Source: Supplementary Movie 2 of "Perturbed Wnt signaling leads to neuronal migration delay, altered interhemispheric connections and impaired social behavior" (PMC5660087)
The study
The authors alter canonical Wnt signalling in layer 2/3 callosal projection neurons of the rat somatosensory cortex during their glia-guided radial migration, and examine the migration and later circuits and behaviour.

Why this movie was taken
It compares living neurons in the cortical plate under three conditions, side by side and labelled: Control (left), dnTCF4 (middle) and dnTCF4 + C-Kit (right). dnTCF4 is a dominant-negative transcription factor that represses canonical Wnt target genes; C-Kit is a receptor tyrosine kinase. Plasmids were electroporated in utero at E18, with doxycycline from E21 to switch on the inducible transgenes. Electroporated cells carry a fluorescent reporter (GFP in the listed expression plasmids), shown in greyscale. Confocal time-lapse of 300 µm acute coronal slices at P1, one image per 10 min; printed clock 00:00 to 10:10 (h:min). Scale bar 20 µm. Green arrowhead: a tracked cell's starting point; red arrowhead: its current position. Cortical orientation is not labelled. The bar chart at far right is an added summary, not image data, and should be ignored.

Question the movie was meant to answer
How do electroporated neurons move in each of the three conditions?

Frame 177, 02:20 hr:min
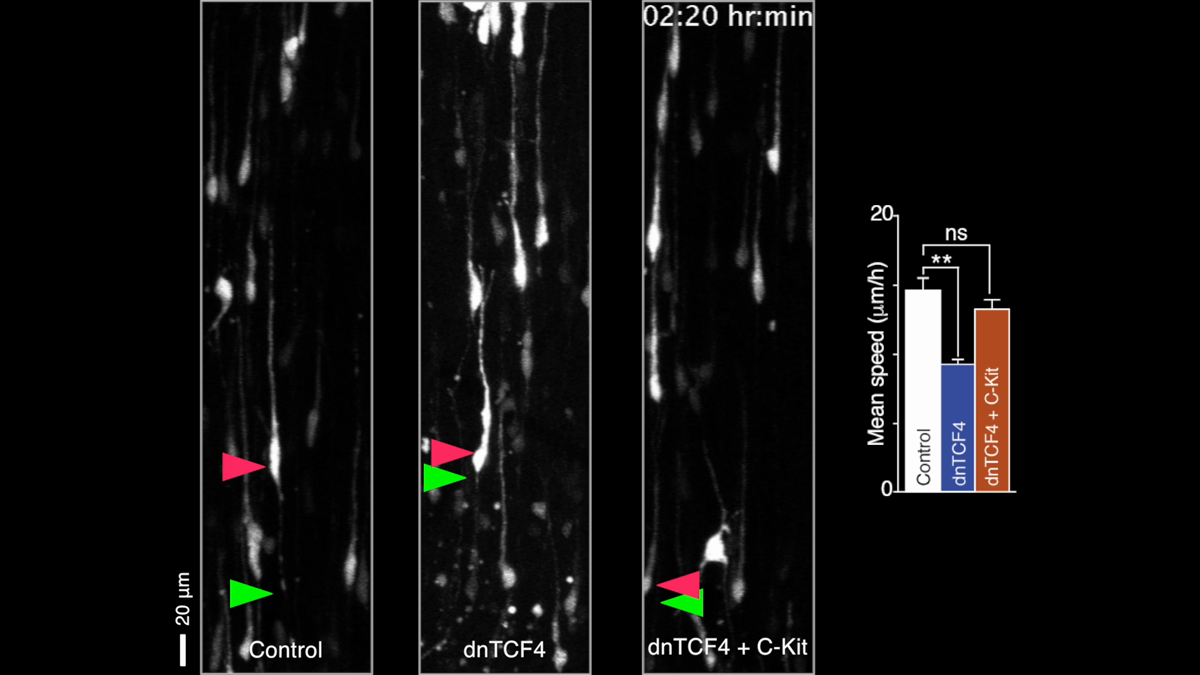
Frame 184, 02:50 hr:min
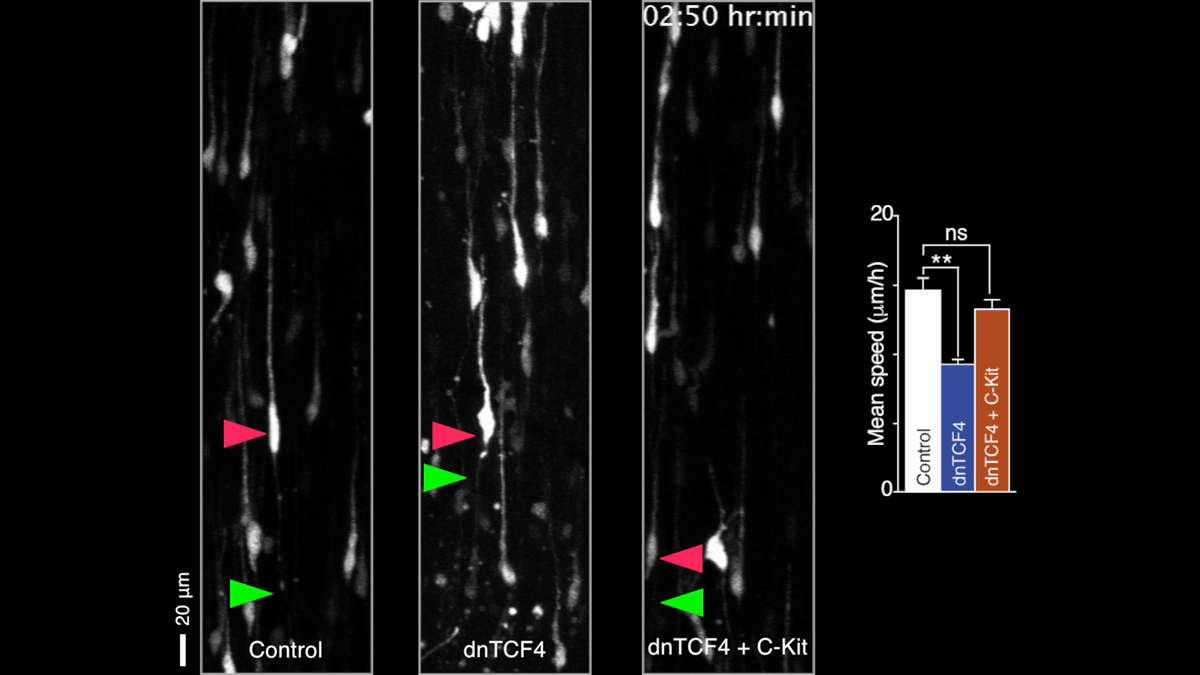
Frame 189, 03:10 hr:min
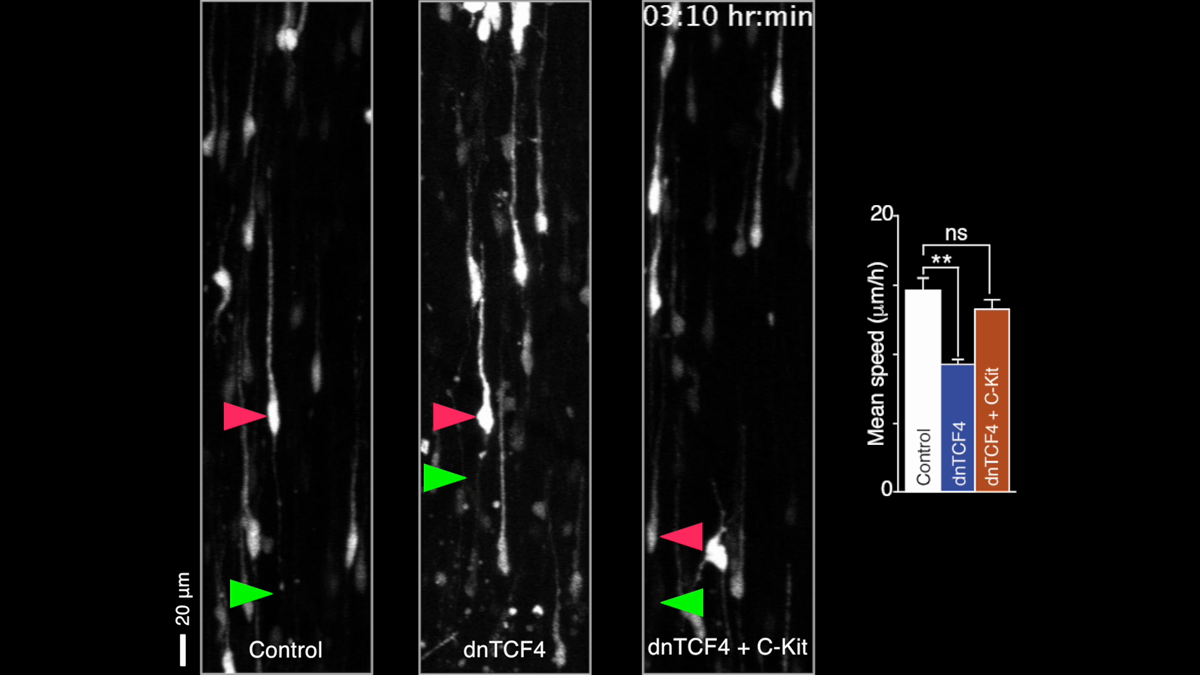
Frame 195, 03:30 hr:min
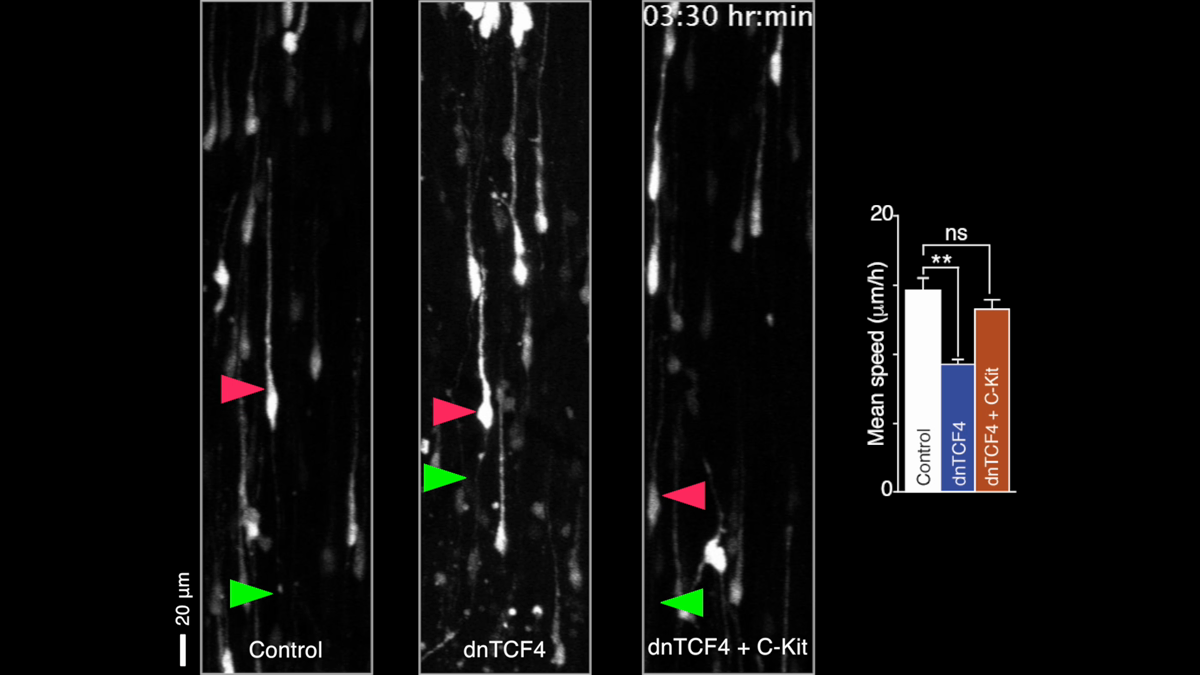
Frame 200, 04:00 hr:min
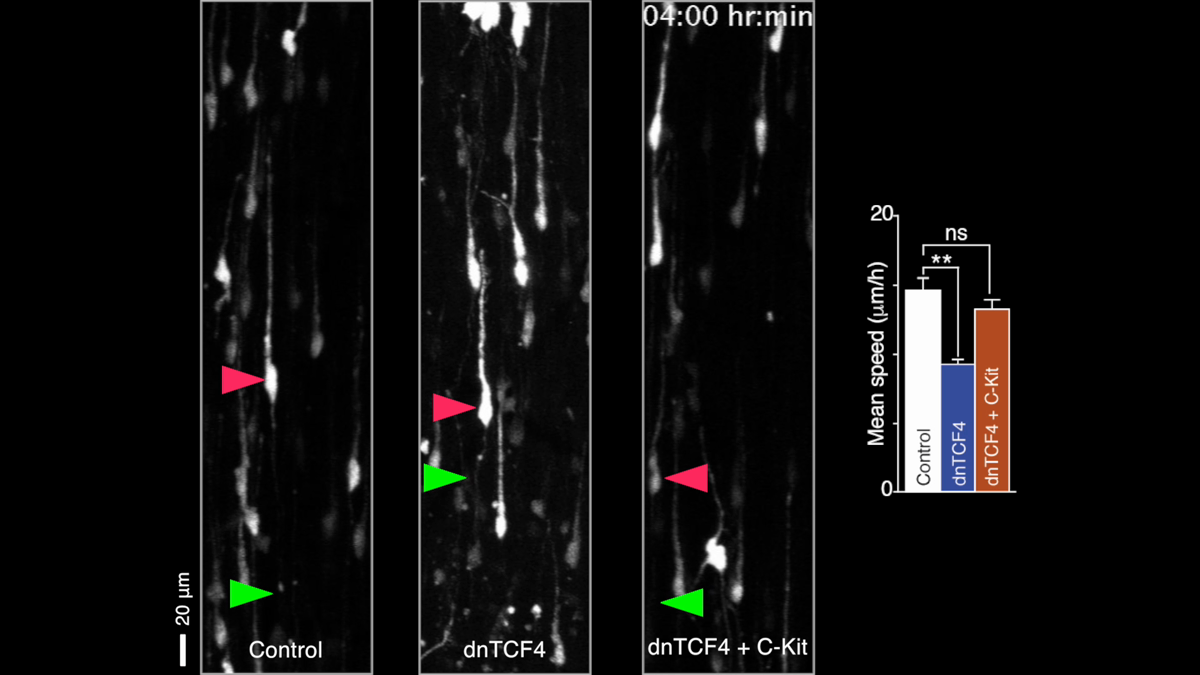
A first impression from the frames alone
A mobile repressed neuron arrests about one cell length behind the stalled tracked neuron and becomes multi-process. Seen: this neuron advances in steps for hours, passing the tracked cell's starting level. By about 08:30 it reaches the rear of the stationary tracked soma, shortens to a wedge with several fine front processes, and gains almost nothing more to 10:10. Earlier, its leading process ran alongside the tracked soma. Inference: arrest may depend on contact or queueing (a shared fibre, a blocked path, or repulsion) rather than on a uniform slowing by dnTCF4. In the control field, the tracked neuron passes a slow neighbour without stopping. If stalls propagate backward, mean speed would mix the cell's own slowing with traffic effects.

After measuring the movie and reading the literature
A climbing neuron halts beside a stalled neighbour
In a Wnt-repressed brain slice, one young neuron climbs quickly for eight hours and then stops beside a stalled neighbour, at a point where its own leading process was already forked; whether the fork or the neighbour stopped it cannot be decided from this movie.

The cause of this arrest is untested: the movie shows no depth or glial fibres, nothing was ablated, and fork stops were not counted across cells.

What is seen is one follower and one leader. The follower climbs about 157 um in steps, averaging about 19 um/h to its stop, then gains only 1-2 um after about 08:20. It is not a uniformly slow cell. The leader had already stopped by about 05:20. The two end 18 um apart along the path and about 15 um apart sideways, with 6-8 um between outlines. "Just behind" is really "behind and beside", without visible contact. The front branches are older than the arrest: the fork is clear from about 04:30-05:00, and a knob marks the site from the first hour. The soma later moves up to that fork and rounds into a wedge.

Against queueing, for this cell: the stop site was marked while the leader was still about 50 um lower; the longest earlier pause was about 65 um behind the leader; and the follower then covered 46 um in 100 minutes towards a cell that was already still. The featured dnTCF4 cells of Movies 3 and 4 (3 of 3, selected by the authors) also slow or stand still with no labelled cell just ahead. A control cell in Movie 3 slows beside a slow neighbour, so the pairing is not specific to repressed cells.

For queueing: of five labelled cells that neared the leader's level after it stopped, three slowed or stopped and two passed. All three within about 15 um sideways were held; the two that passed were about 23 and 65 um away. That ordering has a one-in-ten chance with five cells, and two of the held cells are faint and may lie at other depths. A faint cell climbing close beside the leader might be a counterexample, but its origin is hidden. A dim round body at the fork is a third possible cause.

I keep the fork as the likeliest cause, at about 0.45, with traffic at about 0.25. Fig. 1c appears to show this field at 0, 300 and 450 min, with the follower unmarked and the arrest still to come. The paper plots more pausing, inversion and shorter leading processes under dnTCF4; the passages read do not discuss a stop at a fork or traffic. The nearest outside paper opened, on cadherin-disrupted neurons, shows side branches with a nucleus that does not advance. What remains new is a single stop at an earlier fork and one cluster of three stops.

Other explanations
(a) Local queueing or contact inhibition by the stalled leader, about 0.25 (raised after the count). For: 3 of 3 cells within about 15 um of the leader's line slowed or stopped, 2 of 2 beyond about 23 um passed (with five cells, that ordering arises by chance 1 time in 10). Dim A, on the leader's trailing process, rises from about 470 at 5:40 to about 413 at 7:10 and 407 at 10:00. Dim B goes from 463 at 6:20 to about 430 at 8:20 and 421-427 at the end. Against: follower 6-8 um clear of the leader in projection, pre-existing landmark, no braking. Dim C passed only about 10 um from the follower's process. A faint cell about 5-7 um right of the leader climbs on from y about 375 at 5.2 h to about 290 at 9 h (a check kymograph), but its origin is hidden in the leader's glare, so it is not counted.
(b) Blocking by the stationary dim round body at the fork, about 0.15. For: the soma ends exactly there and bulges into it. Against: identity and depth unknown.
(c) Normal settling or onset of dendrite growth, about 0.10. For: wedge shape, branches. Against: other cells go on past it.
(d) Slice decline or a level-wide stop, about 0.05. Against: 2 of 5 dnTCF4 cells pass, and control and C-Kit cells move to 8-10 h.
(e) Display artefact: excluded; debris steady and track continuous.

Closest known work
PMC5660087 (source; passages and Figs 1-3 opened): same pausing, leading-process instability and a stationary branched dnTCF4 cell; does not describe a stop at a fork or behind a neighbour. PMC4920171 (passages opened), nearest outside paper: cadherin-disrupted cortical neurons form side branches on the leading process and the nucleus does not advance; there the manipulation differs and cells fail to move, whereas this one moved normally to its fork. PMC8243374 (passages opened): BAF loss with Wnt hyperactivity, shorter leading process and less glial engagement; fixed tissue, opposite Wnt direction. PMC5472692 (abstract only): non-cell-autonomous migration defect; no queueing. PMC7642122 (abstract only): leading-process branching and nucleokinesis in interneurons. Left as new: one cell whose stop coincides with its earlier fork, and a small cluster of three stops near one stalled cell.

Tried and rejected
Whole-panel registration was not used for drift (panel bounds partly wrong, dominated by moving cells); debris was used. The brightest-blob leader tracker locked onto the process and was replaced. Backward tracks of dim A, dim C and the edge cell drifted. Repeat forward tracks in a check also failed: dim A froze at about 459, C locked onto the round body and the first D track froze; dim A and C rest on a check forward tracks plus the image strips and kymographs, and B agrees in both. Movie 3 automatic tracks hit window edges, so only images and kymographs are used. Speed against neighbour distance was not fitted (five cells). My first version gave queueing 0.12 and named the passers without the distance-sorted count; that was too strong. No queueing paper turned up in my searches.

